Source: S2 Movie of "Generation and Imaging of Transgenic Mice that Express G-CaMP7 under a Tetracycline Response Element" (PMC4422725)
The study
The authors made a mouse line carrying the calcium indicator G-CaMP7 and the red protein DsRed2 under a tetracycline response element. They crossed it with a CaMKII-tTA driver line, which directs expression to forebrain neurons, and tested where the indicator is expressed and whether it can be used for imaging in the living brain.

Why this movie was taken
It is part of the test of the indicator in the neocortex. A double-transgenic mouse, 4 months old and under isoflurane anesthesia, was imaged by two-photon microscopy through a cranial window, with no stimulus described. The single grayscale panel is taken to be the G-CaMP7 signal (brighter when calcium rises). The plane is layer 2/3 of the posterior (visual) cortex, 200 µm below the brain surface. For still images of this cortex, the paper says the darker areas are shadows of vessels. There are 300 frames, about 0.43 s apart, covering about 129 s; playback is 5x real speed. The clock is at upper left. The field is 254 x 254 µm (about 1 µm per pixel).

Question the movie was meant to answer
Does the G-CaMP7 signal change over time in the cell bodies and in the surrounding neuropil, and if so, where and when?

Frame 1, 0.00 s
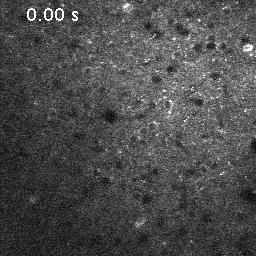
Layer 2/3 of mouse visual cortex is a sheet of pyramidal cell bodies, with interneurons and glia, embedded in neuropil: a dense felt of dendrites, axons and synapses. Here CaMKII-tTA drives G-CaMP7 mainly in excitatory neurons. When a neuron spikes, voltage-gated channels admit calcium, which binds the indicator's calmodulin domain and brightens its fluorophore; pumps and buffers then clear the calcium over hundreds of milliseconds or more. Neuropil signal pools this over many fine processes, including synaptic input. The movie asks whether cells and neuropil show spontaneous activity, which isoflurane is known to reduce and often group into synchronous bursts.

At this moment the neuropil carries a diffuse, grainy glow, with bright specks that are probably dendrites or axons in cross-section. Most cell bodies are dim: faint rings, or soma-sized dark spots about 10 µm across that may be neurons with little resting signal, non-expressing cells or, for some, vessels. A few somata stand out, the brightest as a ring around a darker centre, as expected if the indicator is kept out of the nucleus. They may be active, rich in indicator or loaded with calcium; one frame cannot say. The dimmer flank of the field probably reflects vessel shadow or uneven illumination, not quieter tissue.

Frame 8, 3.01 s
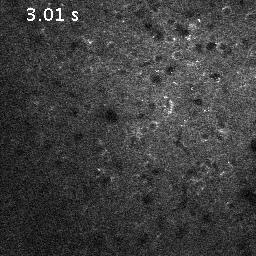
A calcium transient already under way when recording began is now ending, so the bright somata were probably active neurons rather than cells simply rich in indicator. The brightest, near the field edge, is dimmer by 0.43 s, almost gone by 0.86 s and lost in the background thereafter. The bright soma on the dim flank fades over a similar time, about what pumps and buffers would need to clear spike-driven calcium. The soma at the top margin differs: it dips at 0.86 s, is bright again at 1.29 and 1.72 s and is gone by 3.01 s, probably after a second bout of spiking.

The neuropil takes the same course as that cell: it sinks within the first second, partly recovers between about 1.0 and 1.7 s, and settles at a floor by about 2.2 s. The second bout therefore coincides with a brief return of pooled synaptic and axonal activity, which suggests a shared drive. Dark somata stay in place, which argues against a large focus shift. One crescent-rimmed cell stays bright throughout, so its signal probably reflects high indicator or resting calcium.

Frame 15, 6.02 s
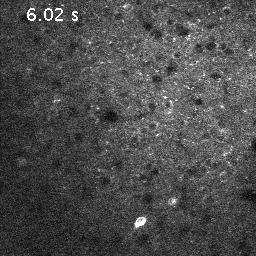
A new bout of activity begins after a quiet stretch, and this time its onset is visible. The neuropil lies at its floor through 3.87 s and starts to rise at about 4.4 s, when no soma is lit. By 5.16 s two neurons about 40 µm apart on the dim flank start to brighten. One climbs slowly, then jumps between 5.59 and 6.02 s into a bright ring around a dim nucleus, with a tapered end that may be a dendrite's base. Calcium is probably accumulating over a run of spikes, exaggerated by G-CaMP7's steep, cooperative calcium binding. Its neighbour rises less and unevenly, perhaps with fewer spikes, and a third, faint soma appears at the outer edge of the flank at 6.02 s.

The neuropil thus leads the somata by roughly 0.7 s and stands about 20% above its floor by 6.02 s, as expected if a wider rise in network input brings a few cells to spike. Most somata stay dark, so recruitment is sparse. The crescent rim keeps its brightness and only loses contrast as the neuropil around it brightens, so no focus shift is needed to explain it.

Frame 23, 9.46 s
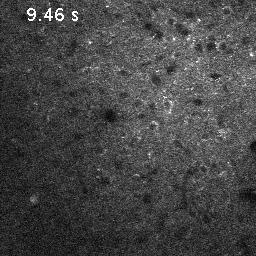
The burst goes on in pulses that engage different cells as calcium is cleared from the two neurons that lit together. The tapered, ring-shaped soma is much dimmer by 6.45 s and faint by 7.31 s; its neighbour has lost most of its signal by 6.45 s. Pumps and buffers probably outpace calcium entry once spiking slows. The top-margin neuron is out of step with the pair, rising at 6.45 s and brightest at 6.88 s. All three rebound at 7.74 s, when the neuropil also recovers slightly from a dip, so a second pulse of shared input is likely. The top-margin neuron then fades by 9.03 s.

A different neuron on the dim flank, more than 100 µm from the pair, is dark at 8.17 s but lit at 9.03 and 9.46 s. The neuropil is still well above its floor through these frames and only then starts to fall, so this cell probably joins the late phase of the same burst rather than firing alone. Participation thus appears sparse, and its members change within a single burst.

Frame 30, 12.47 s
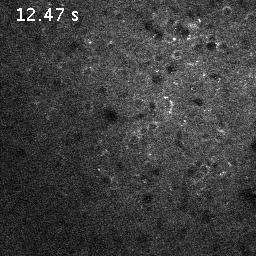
The local network falls quiet as its last active neuron stops. The lone neuron on the dim flank keeps about a third of its peak signal at 9.89 s and is lost in the background by 10.32 s, a smooth decline that calcium clearance after a short bout of spiking can explain. The neuropil sinks over the same second, reaches its floor by about 10.3 s and stays there through 12.47 s. No soma brightens convincingly in that time, so this is probably a lull in shared input of the kind isoflurane promotes.

The remaining changes look mechanical and small. A bright patch beside the dark somata near the top margin weakens after 11.2 s and returns at 12.47 s without a neuropil rise, probably as breathing or pulse moves the tissue slightly; the faint rings around it keep their contrast, so the plane of focus is nearly steady. The largest dark spot intermittently gains a curved dark tail, so it is probably a vessel. The crescent-rimmed cell persists, consistent with high indicator or resting calcium.

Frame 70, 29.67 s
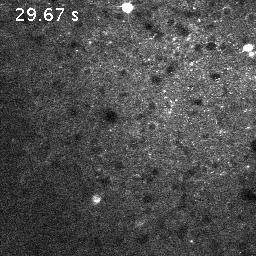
The network passes through two bursts with a silence between them, which strengthens the case for shared input driving cells and neuropil together. The neuropil rises from about 13.2 s and stays high to about 18.5 s. The edge neuron, on the side opposite the dim flank, is lit by 14.19 s, fades by 15.91 s and fires again at 16.77 s, while the top-margin neuron starts only near 16 s and peaks at 17.20 s. Both are dark by 18.92 s. The neuropil then gives two shorter pulses and lies at its floor from about 21 to 25.4 s with no soma active, probably a silent phase of isoflurane's burst-and-pause rhythm.

The second burst recruits cells in turn. The neuropil rises from about 26.0 s; by 26.66 s one bright and two faint somata are lit on the dim flank, with a ring-shaped cell near the opposite edge. The edge and top-margin neurons join by 27.52 s, and the ring has faded by 28.81 s. The tapered flank neuron then fires at 29.24 s and the bright flank cell fires again at 29.67 s, so membership turns over within the burst. The edge and top-margin neurons join both bursts, perhaps because they are more excitable or share strong inputs.

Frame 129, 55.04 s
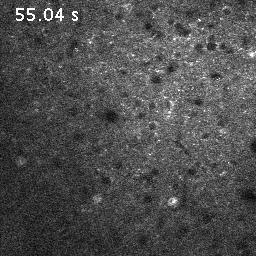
The network finishes one burst, runs through another, and starts a third after a true silence of only about 3 s. At 30.53 s two flank neurons, the tapered one among them, fire strongly; the top-margin neuron outlasts them and fades after 32.25 s. The neuropil sinks, gives two brief pulses near 33.5 and 35.2 s without a lit soma, and is quiet from about 36 to 38 s. It rises again at about 38.2 s. The edge neuron is bright from 39.99 s, the inner flank cell peaks at 41.28 s and the top-margin neuron at 42.57 s; by 44.29 s the top-margin and edge cells are faint.

The burst then decays through neuropil pulses near 46.2, 47.3 and 48.7 s that carry no clearly active soma, perhaps because input is too weak to bring these cells to spike. Only from about 50 to 53 s is the neuropil at its floor. It rises near 53.4 s; the outermost and inner flank cells are lit by 53.75 s, the top-margin neuron by 54.61 s, and the neighbour cell from the burst at 6.02 s forms a clear ring at 55.04 s. The edge soma is barely active although the bright speck beside it lights, so the speck may belong to another cell. The crescent rim persists through the silence, supporting high indicator or resting calcium.

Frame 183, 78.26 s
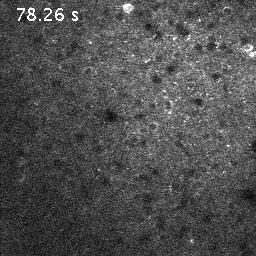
The network completes one burst, passes through a second and begins a third, with silences between and partly repeated membership. The ring-shaped flank neuron peaks at 56.33 s, then neuropil and somata are quiet from about 58 to 63 s. The neuropil rises from about 63.3 s with the outermost flank cell, lit from 63.64 to 65.36 s. The ring cell that fired at 26.66 s is lit at 65.79 s, and the top-margin neuron is intense from 66.22 to 67.51 s, then fades. The edge soma stays dark until 69.23 s, when it fires with a brief late neuropil pulse. No soma is active from about 70 to 75.3 s.

The neuropil rises again at about 75.5 s, with the outermost flank cell lit by 75.68 s and brightest at 76.97 s. By 78.26 s it has nearly faded and the top-margin and edge neurons are bright. The flank cell thus leads the top-margin neuron by about 1 s in both bursts. A travelling wave is an unlikely cause, since bursts under isoflurane cross the whole rat cortex in about 0.1 s (PMC7835516) and the neuropil here rises across the field together; earlier or stronger input to the flank cell, or a lower threshold, fits better. The burst onsets are about 10 and 12 s apart, counting from 53.4 s.

The speck beside the edge neuron is bright from 64.93 to 65.79 s while that soma is dark, again suggesting a separate structure.

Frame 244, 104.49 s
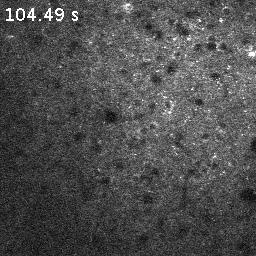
The network takes several seconds to leave one burst, runs through another and starts a third, with the same flank cell leading. After 79 s the neuropil does not fall straight to silence: it pulses roughly once a second, and the top-margin neuron relights weakly with one pulse at 81.70 s. The neuropil reaches its floor only at about 85.3 s. From then to about 89 s no soma is active.

The neuropil rises near 89.2 s. The outermost flank cell is lit by 89.44 s and peaks at 90.30 s, with the inner flank cell beside it in time; the top-margin and edge neurons follow from 90.73 s and are intense by 92.45 s. Both still glow at 93.74 s and fade over the next 2 s, presumably as spiking stops and calcium is cleared. After one brief neuropil pulse near 97 s, the field is silent from about 98 to 101.7 s.

The neuropil rises once more near 101.9 s with the flank cell, which peaks at 102.77 s. The edge neuron fires at 103.63 s and has already dimmed at 104.49 s, when the top-margin neuron is bright and the flank cell is lost. A recurring sequence is thus supported, probably reflecting differences in excitability or input. Onsets are about 13 s apart. The crescent rim persists through the silences.

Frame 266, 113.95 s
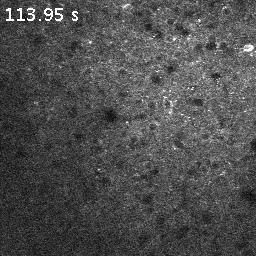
The network works through a burst in pulses, falls silent for about 3 s and fires again. The edge neuron fires in two further separate bouts, at 106.21 and 108.36 s, nearly dark between them at 107.50 s, and each bout rides on a neuropil pulse of about 20%. The top-margin neuron, bright at 104.49 s, is only weakly lit after 104.92 s and takes no part in the last pulse, while a flank neuron lights briefly at 108.36 s. Shared input therefore seems to arrive in repeated pulses that bring different cells to spike. The neuropil reaches its floor by about 109.5 s and no soma is active through 112.23 s.

The neuropil rises again from about 112.4 s. The outermost flank cell, which led the last two bursts, stays dark, and only a faint flank soma appears at 112.66 s. By 113.95 s the edge neuron is a strong ring around a dim nucleus, while the top-margin neuron shows only a partial rim, so neither the leader nor the order of these two is fixed. This onset comes about 10.6 s after the previous one.

The speck beside the edge soma stays dim while that soma is bright, further evidence that it is a separate structure.

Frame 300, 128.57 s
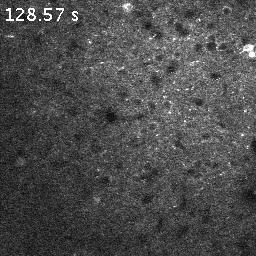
The network ends one burst through a series of shrinking pulses, and a new burst is building when the recording closes. The edge and top-margin somata are both intense from about 114.8 to 116.1 s, decline from 116.5 s and are nearly dark by 118.68 s. The neuropil still pulses near 118.3, 119.9, 121 and 122.6 s. At 120.83 and 121.26 s the edge neuron is intense again while the top-margin cell stays dark. A neuropil pulse of about 20% accompanies it, so it is probably recruited selectively by brief shared input rather than driven alone. A faint flank neuron, the one that fired late at 9.03 s, lights at 122.12 s. No soma is active from about 123 to 126 s.

The neuropil rises near 126.2 s. The outermost flank cell is lit by 127.28 s, the top-margin neuron weakly at 127.71 s, and by 128.57 s both main neurons are bright with two faint flank somata. The flank cell again leads. The speck beside the edge soma is very bright and rounded, and it was dark at 120.83 s when that soma was lit, so it may be a thick dendrite or the cap of another cell.

Across the recording, shared bursts recur 9 to 15 s apart, about 12 s on average, with sparse, partly repeating membership.

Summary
Neurons in layer 2/3, probably mostly pyramidal, alternate between shared bursts and near silence, as isoflurane is known to promote. Synaptic input probably drives spiking, calcium enters and brightens G-CaMP7, and pumps and buffers then clear it. A burst already under way ends by about 2.2 s. Neuropil rises follow at about 4.4, 13.2, 26.0, 38.2, 53.4, 63.3, 75.5, 89.2, 101.9, 112.4 and 126.2 s, 9 to 15 s apart and about 12 s on average. Each active phase lasts about 5 to 12 s. It often begins with a sustained rise and breaks up into pulses roughly 1 s long, and the silences between last only about 2 to 5 s. Recruitment is sparse: about ten somata light clearly, most stay dark, the top-margin neuron joins nearly every burst and the edge neuron most of them, and flank cells join variably. In mice imaged cortex-wide, too, most burst neurons skip many bursts (PMC13333928).

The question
Yes, G-CaMP7 signal changes in both cell bodies and neuropil. The neuropil brightens by about 26% on average from silence to the higher part of bursts, and all four quarters of the field rise and fall together. Somata light only while the neuropil is raised: none of the tracked cells is clearly active in any silence. The edge and top-margin neurons, for example, are intense at 29.67 s, dark from about 21 to 25.4 s, and active again in later bursts. Flank cells light at 6.02, 9.03, 26.66, 30.53, 56.33, 76.97, 90.30 and 102.77 s, among others. Focus and position are nearly steady, and fixed bright features rise only about 11% in bursts, so a uniform change in gain or focus does not explain the glow. Dark cells and vessels brighten too, so part of the neuropil signal is light from out-of-focus tissue. Without electrical recording, spikes and cause remain unknown.

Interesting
1. The network repeats at about 12 s intervals. Slow burst suppression is the likelier cause: neuropil calcium follows the local field potential under isoflurane (PMC9950142), and somata fire within the neuropil bursts. The largest vessel's width barely follows the neuropil, which argues against vessel oscillation, though one vessel is a weak test. I am confident of the repetition and moderately of its cause. Simultaneous EEG, DsRed2 imaging as a calcium-insensitive control, and varied isoflurane would test it.

2. Burst tails break into pulses, and cells join them selectively. The edge neuron fires near 103.6, 106.2 and 108.4 s, and again near 121 s with the top-margin cell dark, each time with a neuropil rise. Recurring waves within a burst, as seen in rats (PMC7835516), are plausible; I am confident of the pulses and unsure of their source. Faster imaging with targeted patch recording would test this.

3. The outermost flank cell lights before the top-margin and edge neurons, usually by about 1 s, in all seven bursts where it fires clearly, but it is silent or nearly so in others. A lower threshold or earlier input is possible, with moderate confidence in the order. The speck beside the edge soma often lights without it, and the reverse, so it is probably another process or cell. Many more bursts, shuffled controls and a z-stack would test these.

